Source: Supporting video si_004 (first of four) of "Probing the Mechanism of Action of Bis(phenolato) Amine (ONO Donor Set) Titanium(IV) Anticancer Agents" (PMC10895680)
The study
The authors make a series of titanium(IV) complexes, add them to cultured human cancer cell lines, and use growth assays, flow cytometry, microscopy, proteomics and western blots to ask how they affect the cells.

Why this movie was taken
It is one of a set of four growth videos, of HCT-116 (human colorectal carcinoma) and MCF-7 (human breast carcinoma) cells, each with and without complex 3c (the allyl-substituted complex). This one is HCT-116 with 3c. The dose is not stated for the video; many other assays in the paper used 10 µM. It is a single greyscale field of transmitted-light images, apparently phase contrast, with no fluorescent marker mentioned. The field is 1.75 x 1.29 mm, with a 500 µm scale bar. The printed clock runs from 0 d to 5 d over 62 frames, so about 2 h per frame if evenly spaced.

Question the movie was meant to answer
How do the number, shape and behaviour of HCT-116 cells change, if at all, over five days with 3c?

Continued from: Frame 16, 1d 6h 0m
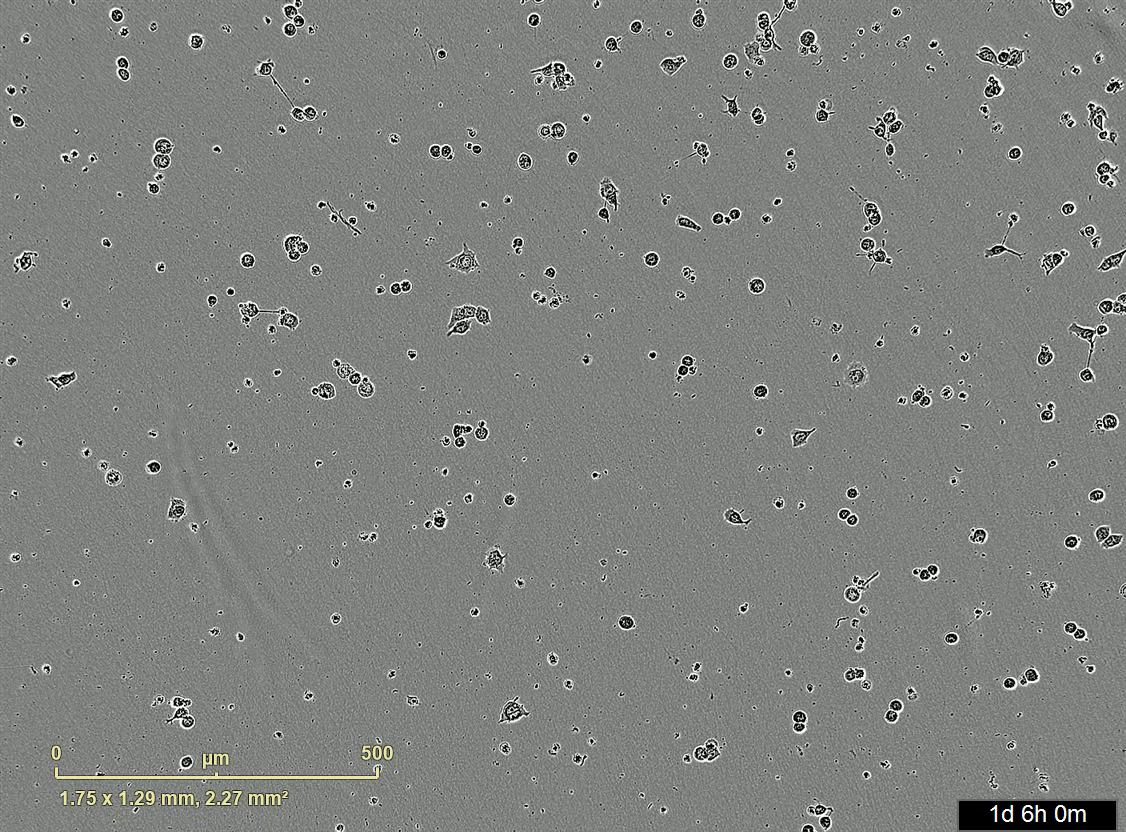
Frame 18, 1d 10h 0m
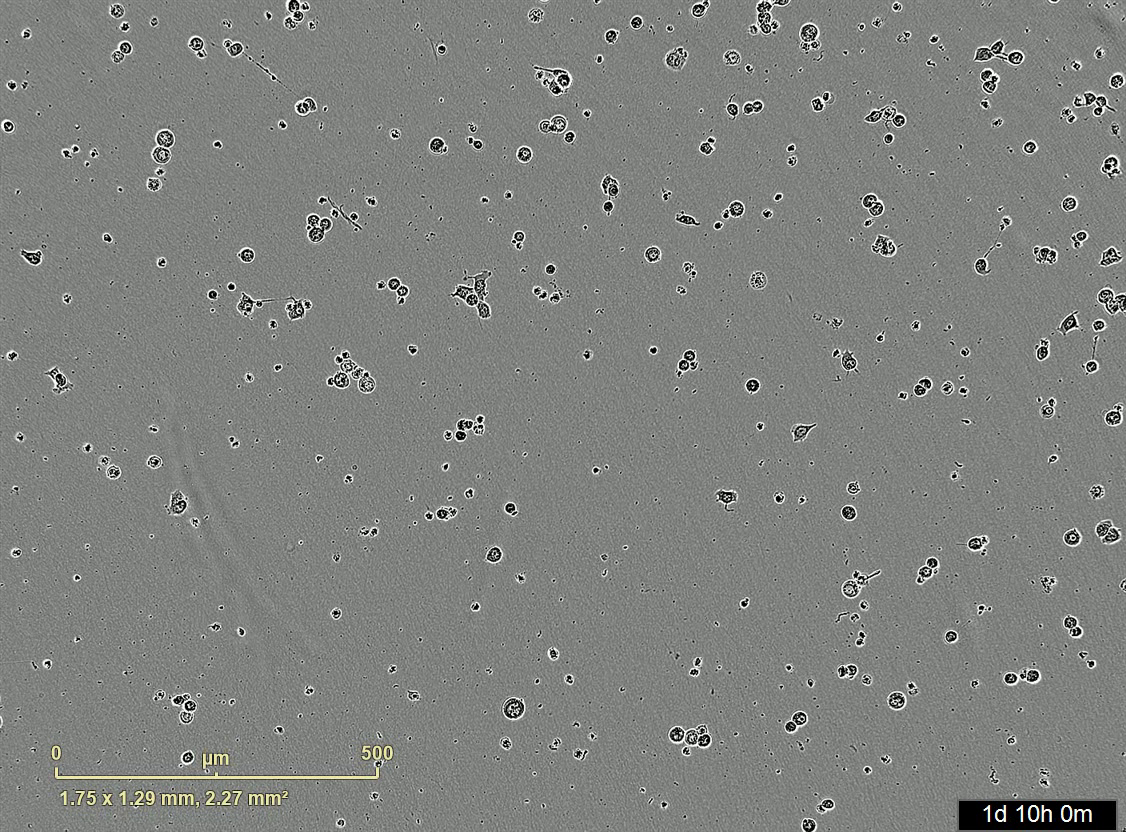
HCT-116 cells contract further between 30 and 34 h, and several compact doublets now become single cells. In at least three places, including one at lower right and one left of the upper centre, a touching pair that had formed from one rounded cell at 16–20 h becomes one round body. These were therefore probably real divisions whose daughters never fully separated, and furrow regression, leaving a binucleate cell, is the simplest explanation. In the two cleanest cases the single outline keeps about three quarters of the pair's area, close to what joining two spheres would give and more than would remain if one partner were lost. Re-fusion or close overlap remains possible. In other cells, integrin adhesion is normally needed for the final cut between daughters, although active Ras can bypass this (PMC6702736), so poor attachment alone may not explain it here.

Other cells look damaged. A smooth round cell right of centre enlarges by 32 h and is pale and coarsely granular by 34 h, suggesting swelling or blebbing before death. A few others become similarly granular, and a spiky cell at right turns lobed.

Several spread cells, including two star-shaped ones below centre, also round up, for mitosis or from adhesion loss. The cell above the former arc-shaped trio contracts, moves and joins it, so motility and contact persist locally.

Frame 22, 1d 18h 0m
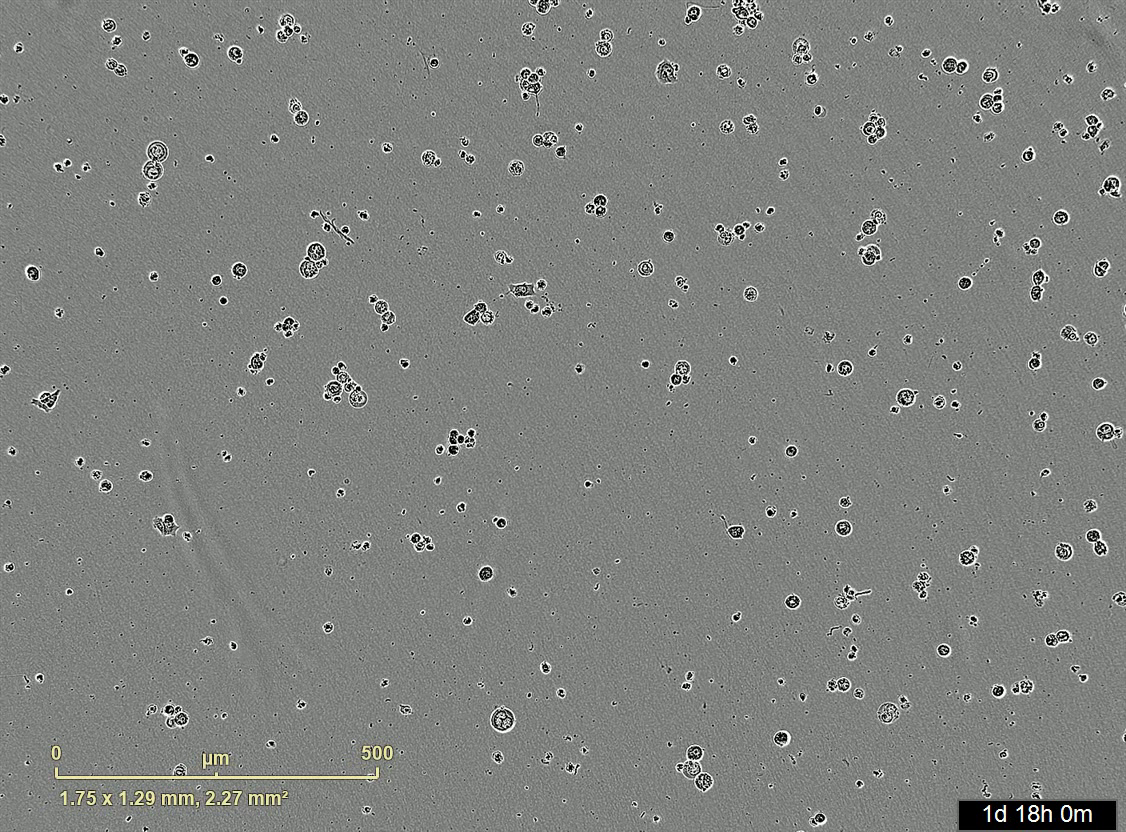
Most HCT-116 cells lose their remaining grip on the dish between 34 and 42 h, and some then degenerate. At right, an angular cell becomes a spindle by 36 h, rounds by 38 h and is coarsely granular by 42 h, as expected of blebbing or membrane damage after adhesion loss, or death during mitosis. A smooth round cell nearer the centre turns granular by 40 h, as does a large one at lower right.

Other cells, including a spiky one right of centre, round up and stay single for 4 to 6 h. This weakens normal mitotic entry as the main cause; mitotic arrest or failing integrin adhesion fits better. A doublet there becomes one larger round cell by 38 h and remains so, consistent with failed cytokinesis, although fusion cannot be excluded.

A minority still resists: from the former arc group, one cell crawls away and spreads into a polygon while its partners round. Without visible net growth, 3c-induced growth failure looks more likely, pending the untreated control.

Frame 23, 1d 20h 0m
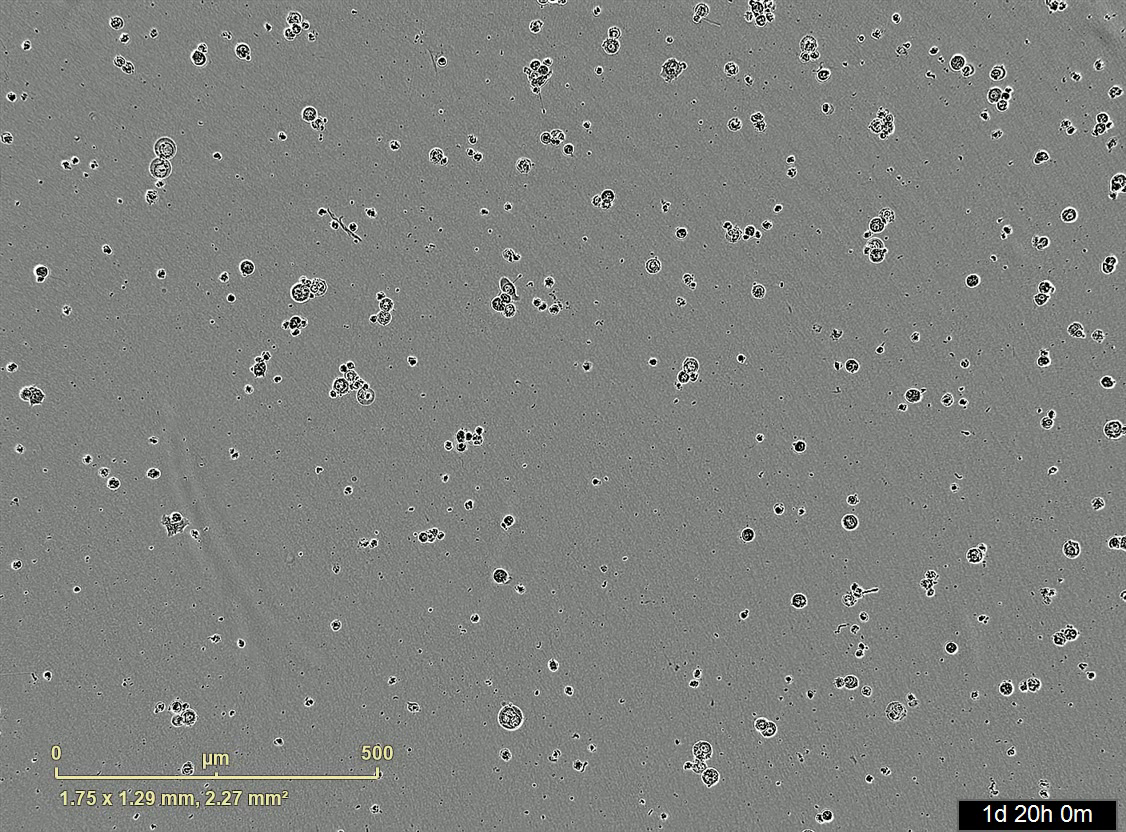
Several of the last well-attached HCT-116 cells are now letting go, so most holdouts are joining the adhesion loss rather than starting a recovery. The polygonal cell that had crawled away from the old arc group pulls in its corners, becomes a smooth oval and is back against its rounded partners. A spiky cell at far left becomes compact and lobed, and a tailed cell right of centre rounds up. Integrin adhesions are probably failing under actomyosin tension. Another angular cell, at lower left, still holds.

Damage advances unevenly. The large pair at upper left swells slightly, with a clear rim widening around granular contents, as expected when volume control or the membrane fails. In a pair below and to its right, one partner becomes smaller and lobed, probably blebbing or breaking up.

A large round outline low and right of centre resolves into two round bodies. It had already looked like a pair at 40 h, so two overlapping cells rolling apart explain this better than division. Overall growth remains absent.

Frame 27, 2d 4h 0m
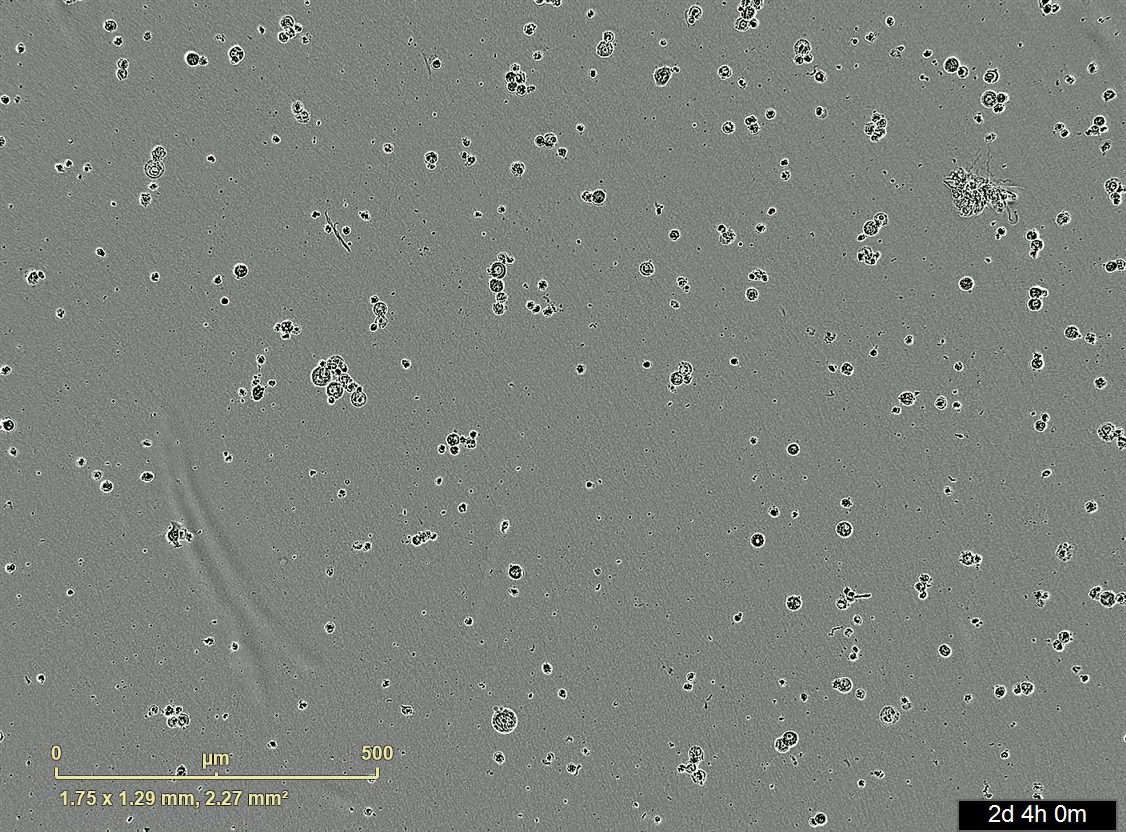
HCT-116 cells continue to degenerate without recovering or regrowing, and many survivors hold only weakly to the dish. The large rounded pair beside the left-hand cluster shifts about 40 µm up to 50 h, then lies against that cluster by 52 h, a further jump of roughly 100 µm that fits passive drift after adhesion failure better than crawling. In the swollen pair at upper left, one partner shrinks from 46 h to a small lobed body by 48 h, as expected if its membrane failed and its contents leaked. The former arc-group crawler finishes rounding.

The angular cell at lower left tightens into a triangle by 48 h, contracts to an oval by 50 h, then shows short points again. A lobed cell at far left also lengthens into a spindle at 46–48 h before rounding. Integrins and actomyosin therefore still work in a few cells.

The spiky mass at upper right appears within 2 h, too fast for colony growth; it is probably settled debris or precipitate.

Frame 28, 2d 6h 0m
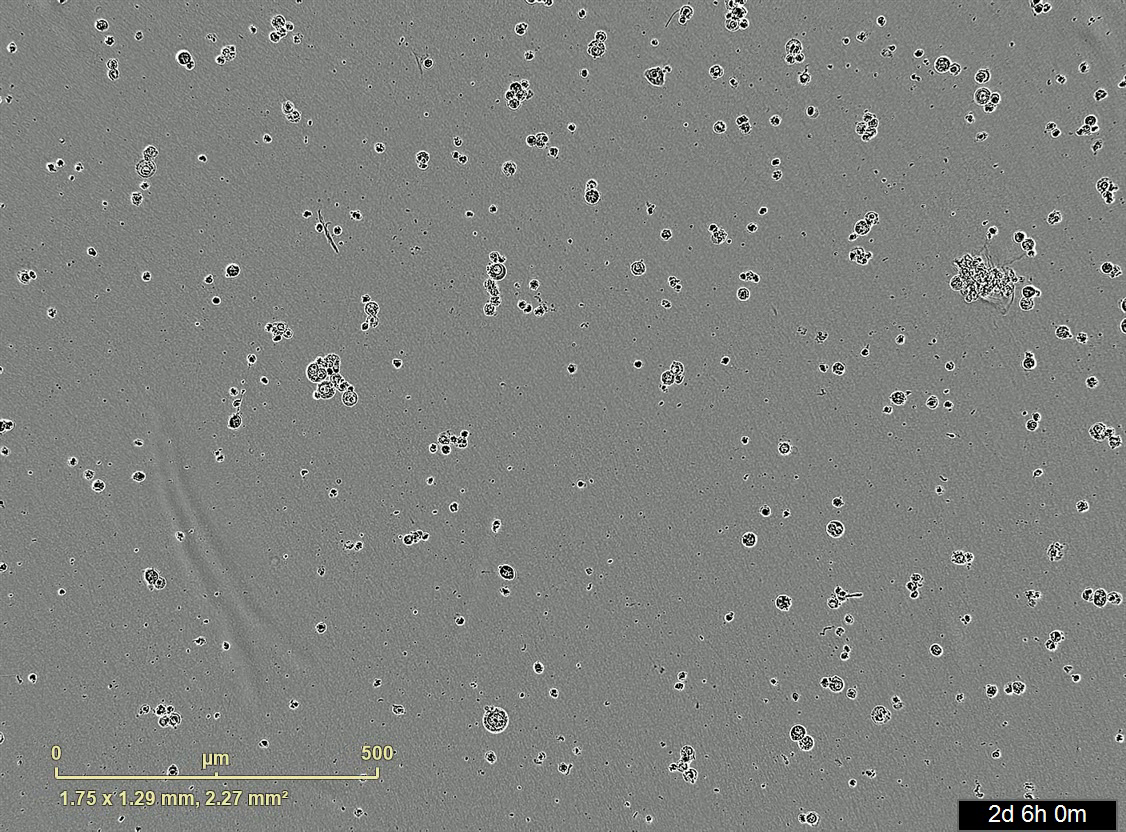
HCT-116 cells keep losing anchorage and integrity between 52 and 54 h, with no clear division or regrowth. The angular holdout at lower left appears to have let go: its site now holds only the small body that had lain beside it, while a round cell with a smaller partner lies roughly 70 µm away. Adhesion failure followed by passive drift would explain this, though a short crawl before rounding is possible. Other touching pairs pivot or shift as units, so their members still stick to one another better than to the dish.

Damage also advances in cells that stay in place. Right of centre, one round cell whose rim was already uneven at 52 h keeps small knobs around it, as in blebbing, when cortical tension pushes out weakly anchored membrane. Two below it become coarser inside, and a round cell near the upper left now looks like several small bodies, probably fragmentation.

The spiky mass travels about 130 µm and lands among rounded cells, supporting loose debris or precipitate.

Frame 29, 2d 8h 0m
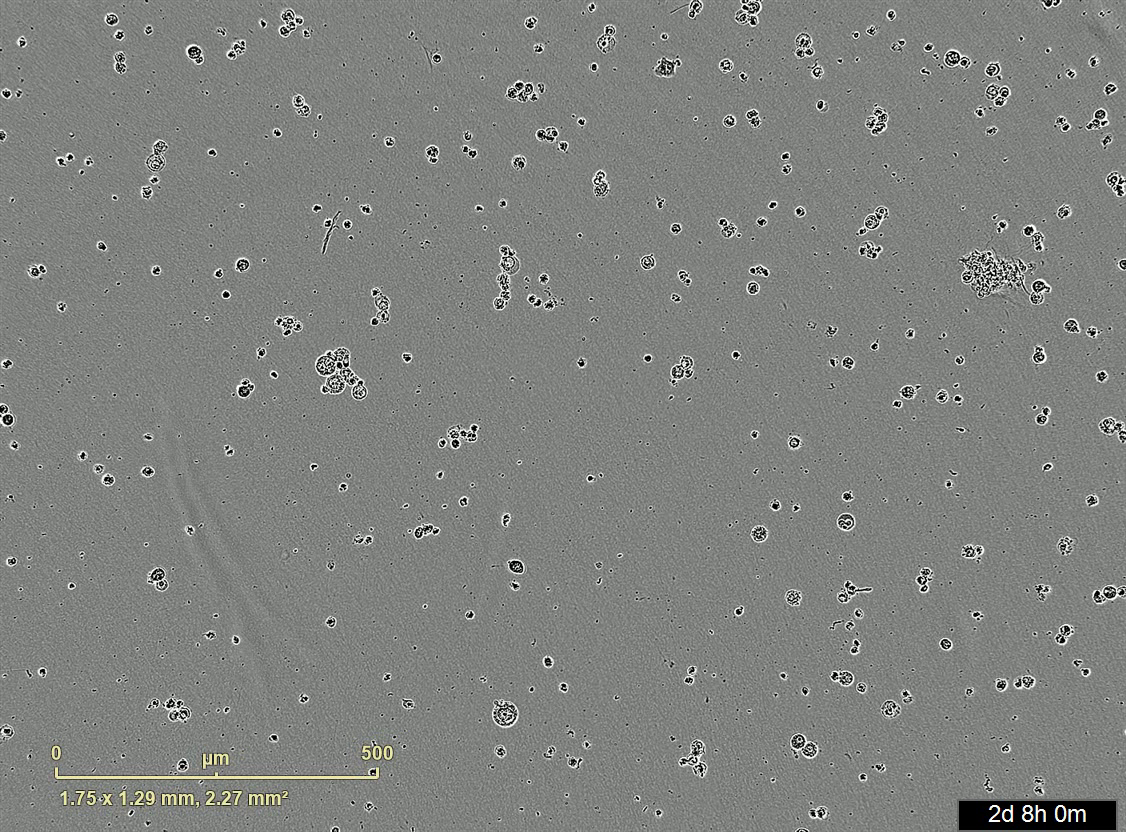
HCT-116 cells keep deteriorating between 54 and 56 h, with no clear division, respreading or regrowth. Right of centre, a smooth round cell becomes coarsely granular while the larger one above it clears around a few dense inclusions, as expected from vacuolation or failing volume control. The knobbed cell below them also stays rounded and looks coarser, so its blebbing has not led to recovery. An angular cell near the top loses its point and becomes a knobbly ball, probably by retraction and blebbing.

In the left-hand cluster, the large bodies stay pressed together and their shared border is hard to follow. Overlapping rounded cells explain this without fusion or division.

To the left of the cluster, a round cell closes a gap of roughly 40 µm to small bodies above it. Passive drift after weak adhesion, or recoil of a tether, seems likelier than crawling. The whole field shifts slightly, so only relative movement counts.

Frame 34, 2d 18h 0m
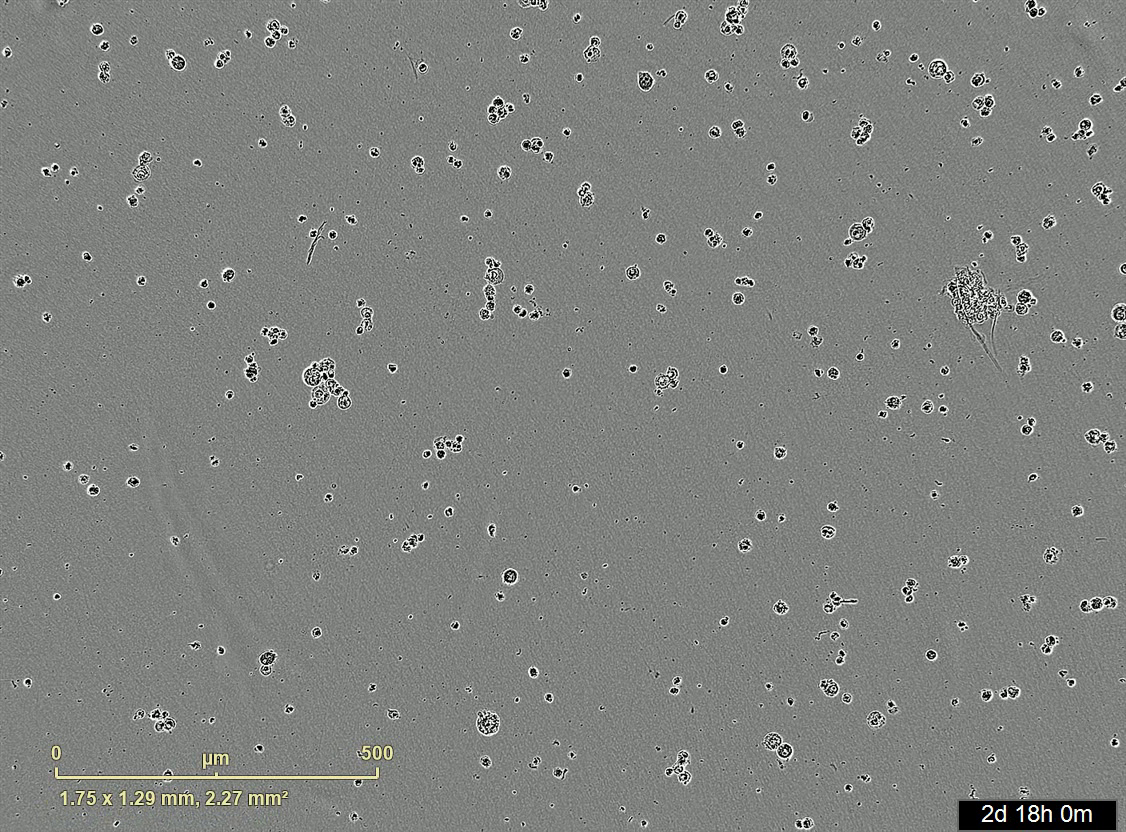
HCT-116 cells remain without net growth and lose membrane integrity one by one between 56 and 66 h, with no convincing division or re-formed island. The vacuolated cell right of centre shrinks abruptly between 58 and 60 h to a smaller, coarse body and stays that way, as expected if its membrane failed after swelling. The largest granular cell, near the bottom, loses its smooth rim and becomes lobed, which fits blebbing or fragmentation. A cell at upper right appears to swell instead, so neighbours are at different stages.

Some cells are still active. The knobbly ball near the top becomes pointed by 62–64 h, then smooth and oval by 66 h, so its cortex probably still works; my earlier reading of one-way degeneration was too strong.

At lower left, a rounded cell and its small partner travel roughly 220 µm together without spreading, probably drifting on failed adhesions. The spiky mass turns and exposes long fibres, further supporting debris.

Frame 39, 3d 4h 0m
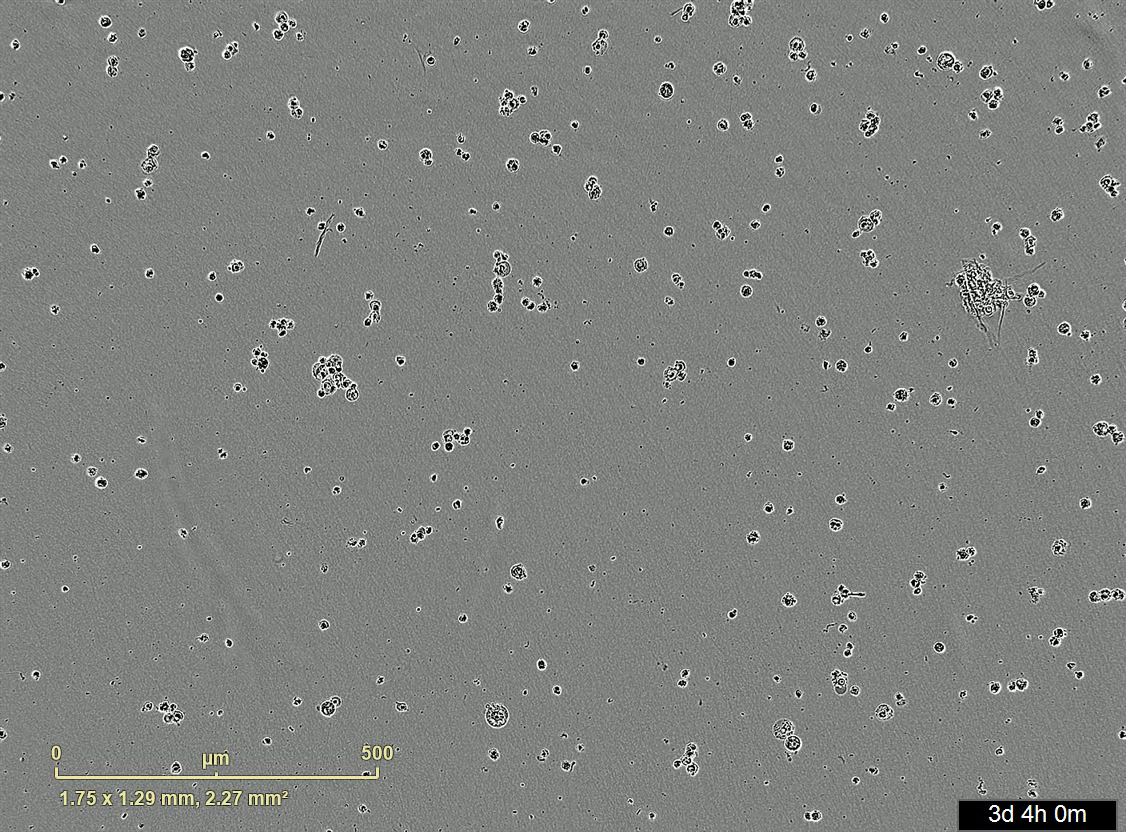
HCT-116 cells stay in a non-growing, rounded state between 66 and 76 h, with no clear division or respreading, while damage spreads to some of the smoother survivors. In the left-hand cluster, the large body at its edge goes from smooth to coarse and lobed. A dark round cell below centre turns pale and granular by 70 h, and a clear, swollen cell right of centre ends as a granular mass among its partners. All fit loss of volume control followed by blebbing or membrane failure, although phase contrast alone cannot tell apoptosis from necrosis. The largest granular cell near the bottom regains a rounder outline around coarse contents, which weakens the last note's suggestion of fragmentation.

The drifting pair at lower left travels roughly 120 µm by 70 h, pivoting on the way, then stops without spreading, so it probably lodged rather than rebuilt integrin adhesions. The formerly pointed cell near the top shifts about 30 µm relative to its neighbours, mostly in the last 2 h and still rounded; loss of hold and drift explain this better than crawling. Most other bodies hardly move, so growth failure now looks sustained.

